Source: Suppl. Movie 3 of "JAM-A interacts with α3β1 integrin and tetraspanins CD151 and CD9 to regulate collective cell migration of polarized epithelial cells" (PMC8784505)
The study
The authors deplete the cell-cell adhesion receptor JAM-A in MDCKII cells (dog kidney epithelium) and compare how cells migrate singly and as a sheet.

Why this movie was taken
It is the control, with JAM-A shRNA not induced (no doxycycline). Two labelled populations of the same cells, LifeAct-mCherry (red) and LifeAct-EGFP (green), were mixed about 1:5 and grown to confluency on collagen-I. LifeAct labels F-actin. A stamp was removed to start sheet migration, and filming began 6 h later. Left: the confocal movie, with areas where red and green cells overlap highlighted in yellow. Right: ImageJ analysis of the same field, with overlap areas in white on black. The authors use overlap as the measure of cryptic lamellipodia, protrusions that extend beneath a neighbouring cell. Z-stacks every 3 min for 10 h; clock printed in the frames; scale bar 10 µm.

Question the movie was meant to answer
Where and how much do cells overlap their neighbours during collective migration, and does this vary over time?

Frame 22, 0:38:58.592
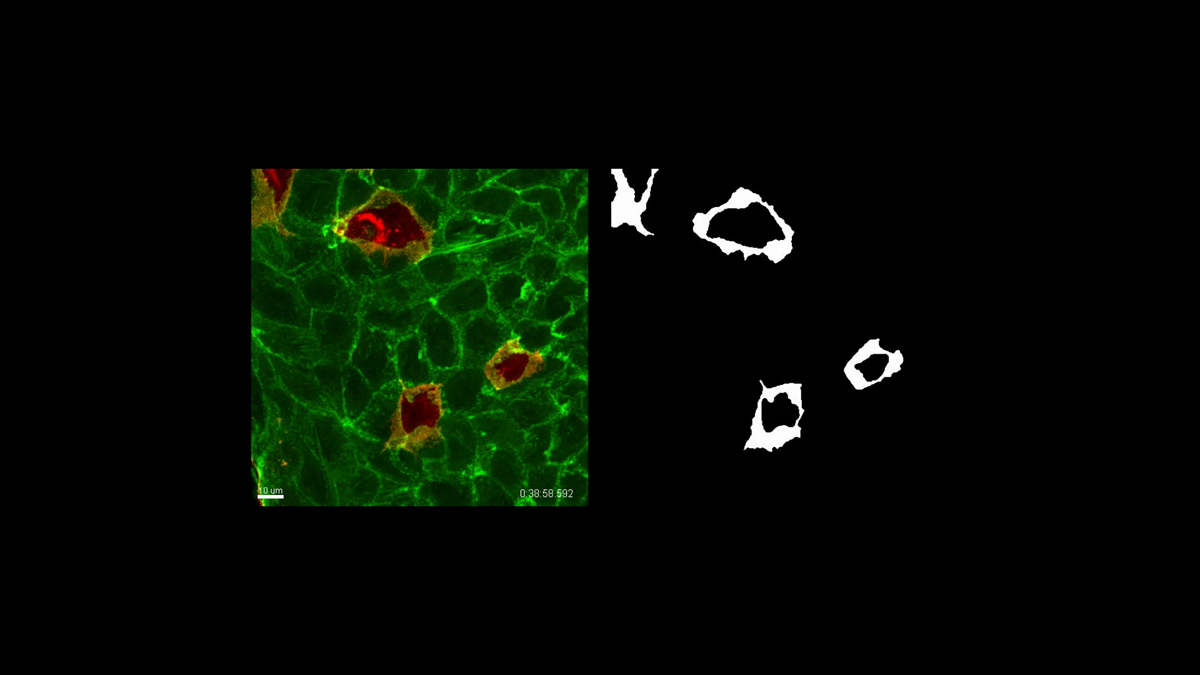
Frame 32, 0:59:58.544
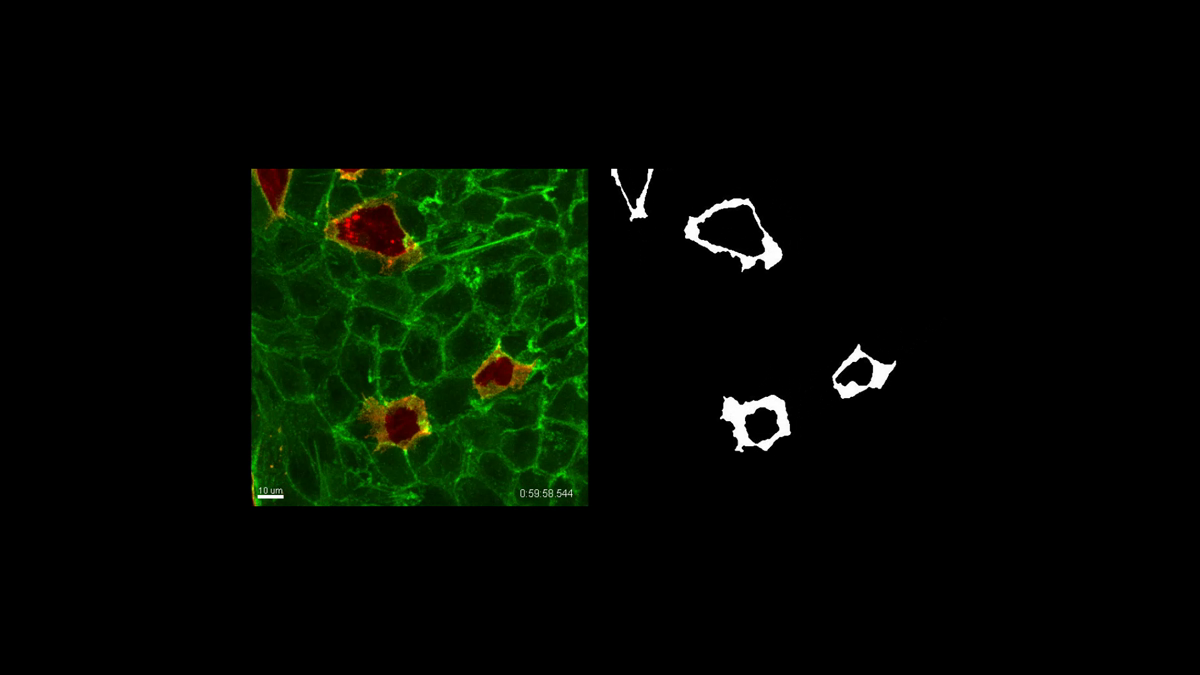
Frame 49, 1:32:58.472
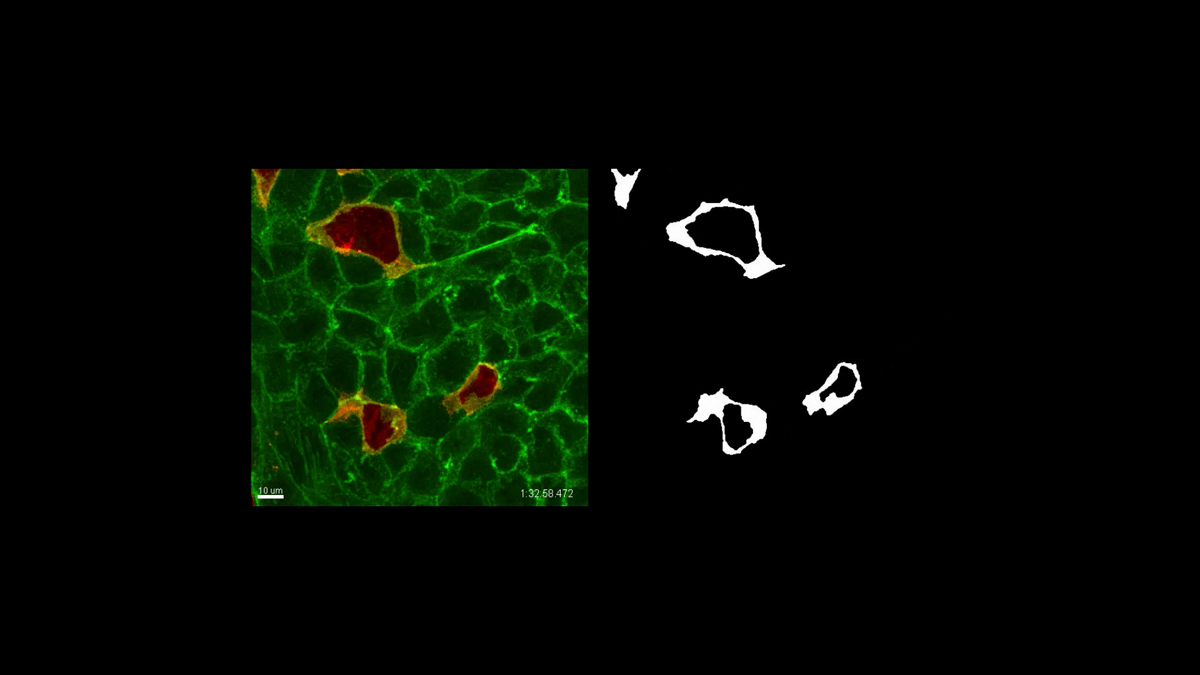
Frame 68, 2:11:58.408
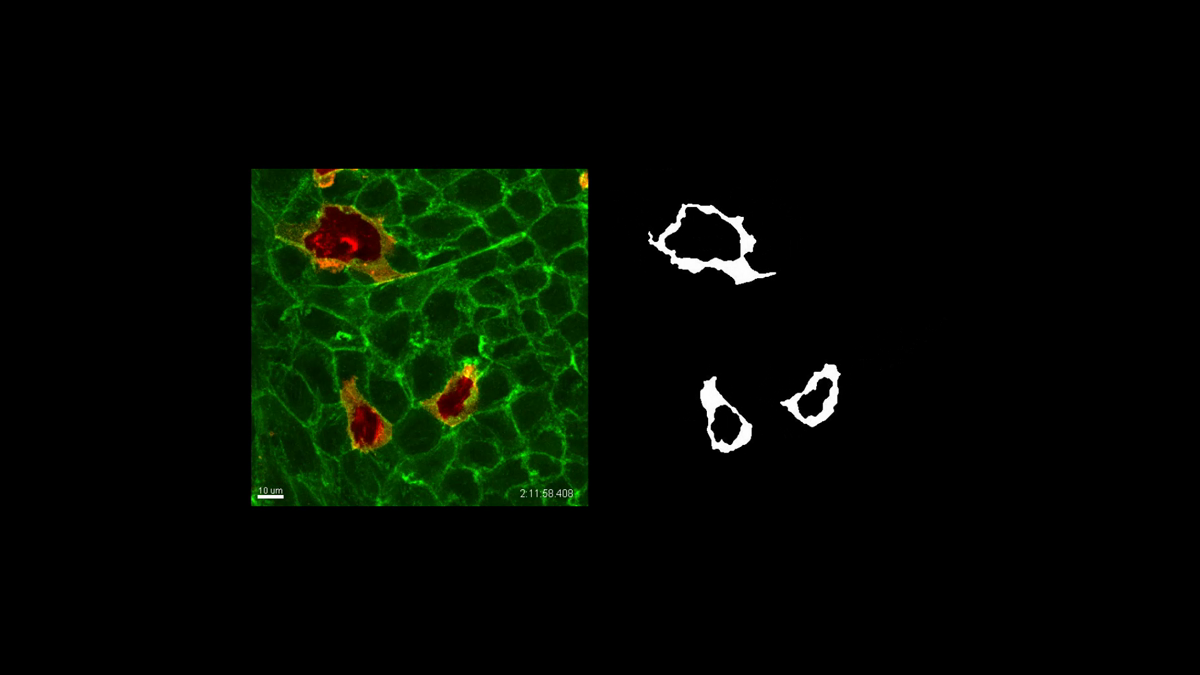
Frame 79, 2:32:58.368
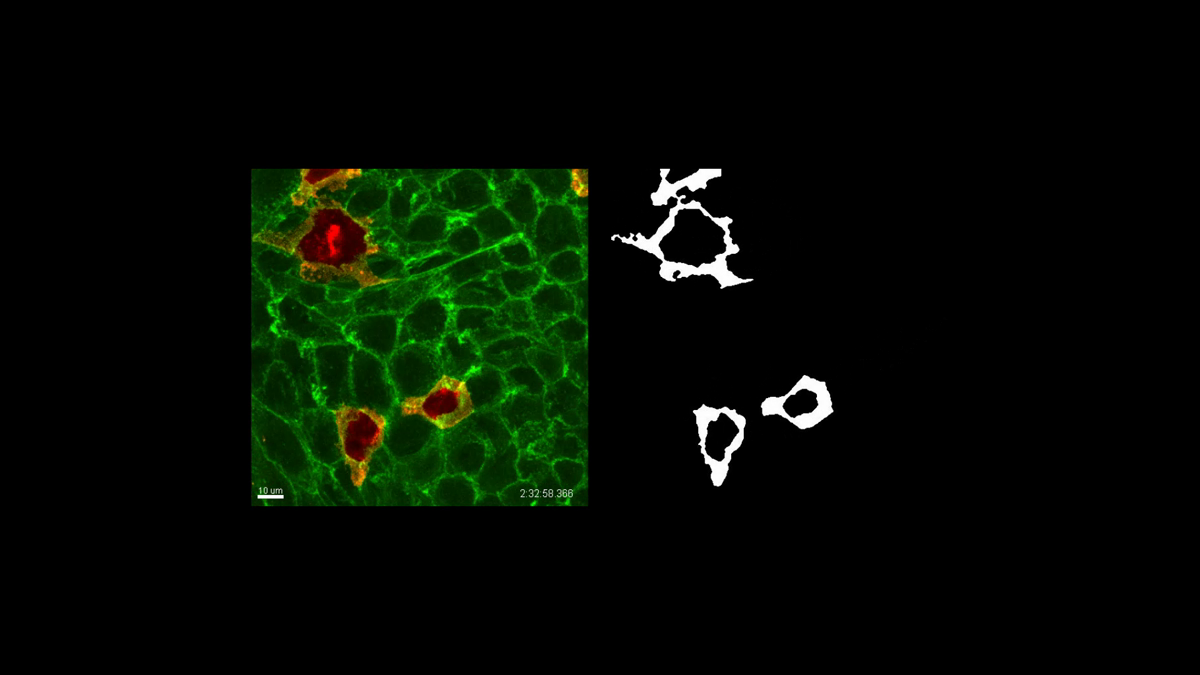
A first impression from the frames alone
Actin rings recur about every 18 to 21 minutes in one lobe, while the lobe itself persists. Seen: LifeAct-mCherry repeatedly forms arcs, rings and patches in the same cell (for example 0:39, 1:57, 2:30, 3:24, 3:39, 4:48). Earlier notes place flank peaks at 2:42, 3:00, 3:18, 3:39, about 4:00 and 4:18 to 4:21, alternating with actin deeper inside. The lobe outline stays extended between pulses. Known: excitable actin waves, circular dorsal ruffles and macropinocytosis can all make such rings. Inference: an actin oscillator may run locally inside a long-lived cryptic protrusion, so assembly and edge advance are partly uncoupled. The background does not predict a rhythm. Limits: one cell, 3-minute sampling, flattened stack, and extra rings near 4:00 and 4:27.

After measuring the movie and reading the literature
Actin rings recur about every 18 minutes in one cell
In one kidney cell inside a crowded migrating sheet, bright rings of actin came back about every 18 to 21 minutes for nearly three hours, alternating between one protruding lobe and the cell interior; no other cell examined clearly did the same.

MDCK cells in a migrating sheet push thin protrusions beneath neighbours. The first reader saw actin rings recur every 18 to 21 minutes in one such lobe while the lobe persisted, and proposed a local oscillator partly uncoupled from edge advance.

What cannot be tested comes first. The movie is a flattened stack at 3 min without inhibitors or sensors. Plane, mechanism and wave direction are therefore unknown, and the rhythm rests on one cell and eight intervals.

The rings are real. With repeats removed and a missing time point corrected, the large upper red cell shows rings, C-shapes and bars for about five hours. From about 1:45 to 4:30 flank and interior alternate (r=-0.59) with an 18 min autocorrelation peak. Correcting for choice of window leaves p=0.021 for the flank and 0.0013 for the interior. Focus and illumination do not follow the pulses.

Several results go against the strong reading. Over the reader's full span the flank alone is not rhythmic (p=0.48), and before 105 min rings form elsewhere in the cell without rhythm. A blind scan finds this cell only at p=0.035, with a 24 min period in another window, and also scores a knock-down cell without visible recurrent rings. Nor is the lobe clearly uncoupled: in the rhythmic window its area shrinks 6 to 9 min after pulses (p=0.020-0.026), though not significantly over the full span.

The best explanation is recurrent self-organised actin waves with a recovery time; repeated excitation cannot be told from a true oscillator. Thirteen of 73 bright patches cross from lobe to interior, but 60 do not, so I leave basal and dorsal sites equally likely.

Rings are seen in 2 of 5 other movies; a lobe rhythm with rings in 1 of 7 tracked cells. Nothing follows about JAM-A.

I found no rings or rhythm in the parts of the paper examined. Figs 3 and 6 plot mean overlap and mean gain and loss; text and supplement searches found none. The nearest opened paper reports dorsal ruffles re-forming at one place about every 20 min; periodic ruffles, ventral waves and epithelial basal waves are also known. This is a new case of a known kind, new only in its setting. The authors' raw z-stacks and 40 control videos would decide plane and frequency.

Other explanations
1. Circular dorsal ruffles or macropinocytosis (about half of the wave class): same shapes, and published recurrence of about 20 min at one place (PMC5902610). Dextran and z-planes would decide; untested.
2. Repeated excitation with a typical spacing rather than an oscillator (about 45%): 8 intervals, no rhythm before 105 min, weak over the full flank record. A refractory excitable system would look the same.
3. Chance grouping of irregular pulses (about 10%): region was fixed after inspection; window-corrected p=0.0013-0.021, but the sector-and-window scan is only p=0.035 with a different solution, among 7 cells scanned.
4. Focus drift or illumination (under 3%): field green intensity and sharpness vary under 3% and do not follow the flank (r=-0.02, 0.06); other red cells r=0.00.
5. Repeated frames or time gap (under 2%): removed and corrected.
6. Ordinary edge ruffling (about 10% for flank events): fits the upper-right cell, not closed rings over the nuclear area.
7. Signal from green neighbours (under 5%): rings are in the mCherry channel, also where no overlap is marked. Green is brighter in ring pixels (74.7 versus 49.7), confounded by location.

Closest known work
Nearest, PMC5902610 (opened by keyword): circular dorsal ruffles re-form at the same location about every 20 min. Same: ring form, recurrence at one place, period. Differs: dorsal, RAB35/growth-factor setting. Left as new: only the setting, one unstimulated MDCK cell inside a migrating sheet, with rings alternating between a neighbour-overlapped lobe and the interior.
PMC4289068 (opened by keyword): fibroblast circular dorsal ruffles recur every 5-6 min, stall at edges, annihilate and spiral as an active medium. Differs: isolated fibroblasts, about three times faster.
PMC3206032 (opened by keyword): ventral F-actin waves, 1.61 µm/min, reduced by Rac and PI3K inhibitors. Differs: U2OS, B16 and fibroblasts; no 20 min rhythm in passages read.
PMC12217304 (opened by keyword): expanding LifeAct waves on the basal surface of MCF-10A M3 epithelial cells, increased by EGF and insulin. Differs: transformed cells; no lobe alternation in passages read.
PMC12380181 (opened by keyword): review of signalling and actin waves.
PMC10173786 (not opened; abstract): lamellipodia-like protrusions at MDCK junctions.
PMC7505206 (epithelial Ras/PI3K/ERK waves): not available, so unread.

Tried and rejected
Whole-cell bright fraction: no rhythm. Interior-patch detector: not specific, also scores stress-fibre cells (31% of frames in Movie 8), unused. Whole-cell angular autocorrelation: misses the rhythm even in the focal cell, so its nulls elsewhere are weak. Blind sector-and-window scan in 7 cells: focal p=0.035 at 24 min; other two cells in this movie p=0.51, 0.31; Movie 5 p=0.91; Movie 4 p=0.16; Movie 7 p=0.10; Movie 8 p=0.010 without visible recurrent rings. It neither supports nor cleanly refutes uniqueness. Automatic ring diameters were fragmented; no speed claimed. Focal mask includes the touching upper neighbour around 210-240 min; 105-210 min alone still gives lag 18 min, 0.36. Overlap versus pulse r=0.41 may share brightness. Lobe-shrinkage test fails over 33-288 and 33-105 min. Focus, illumination and repeats rejected.

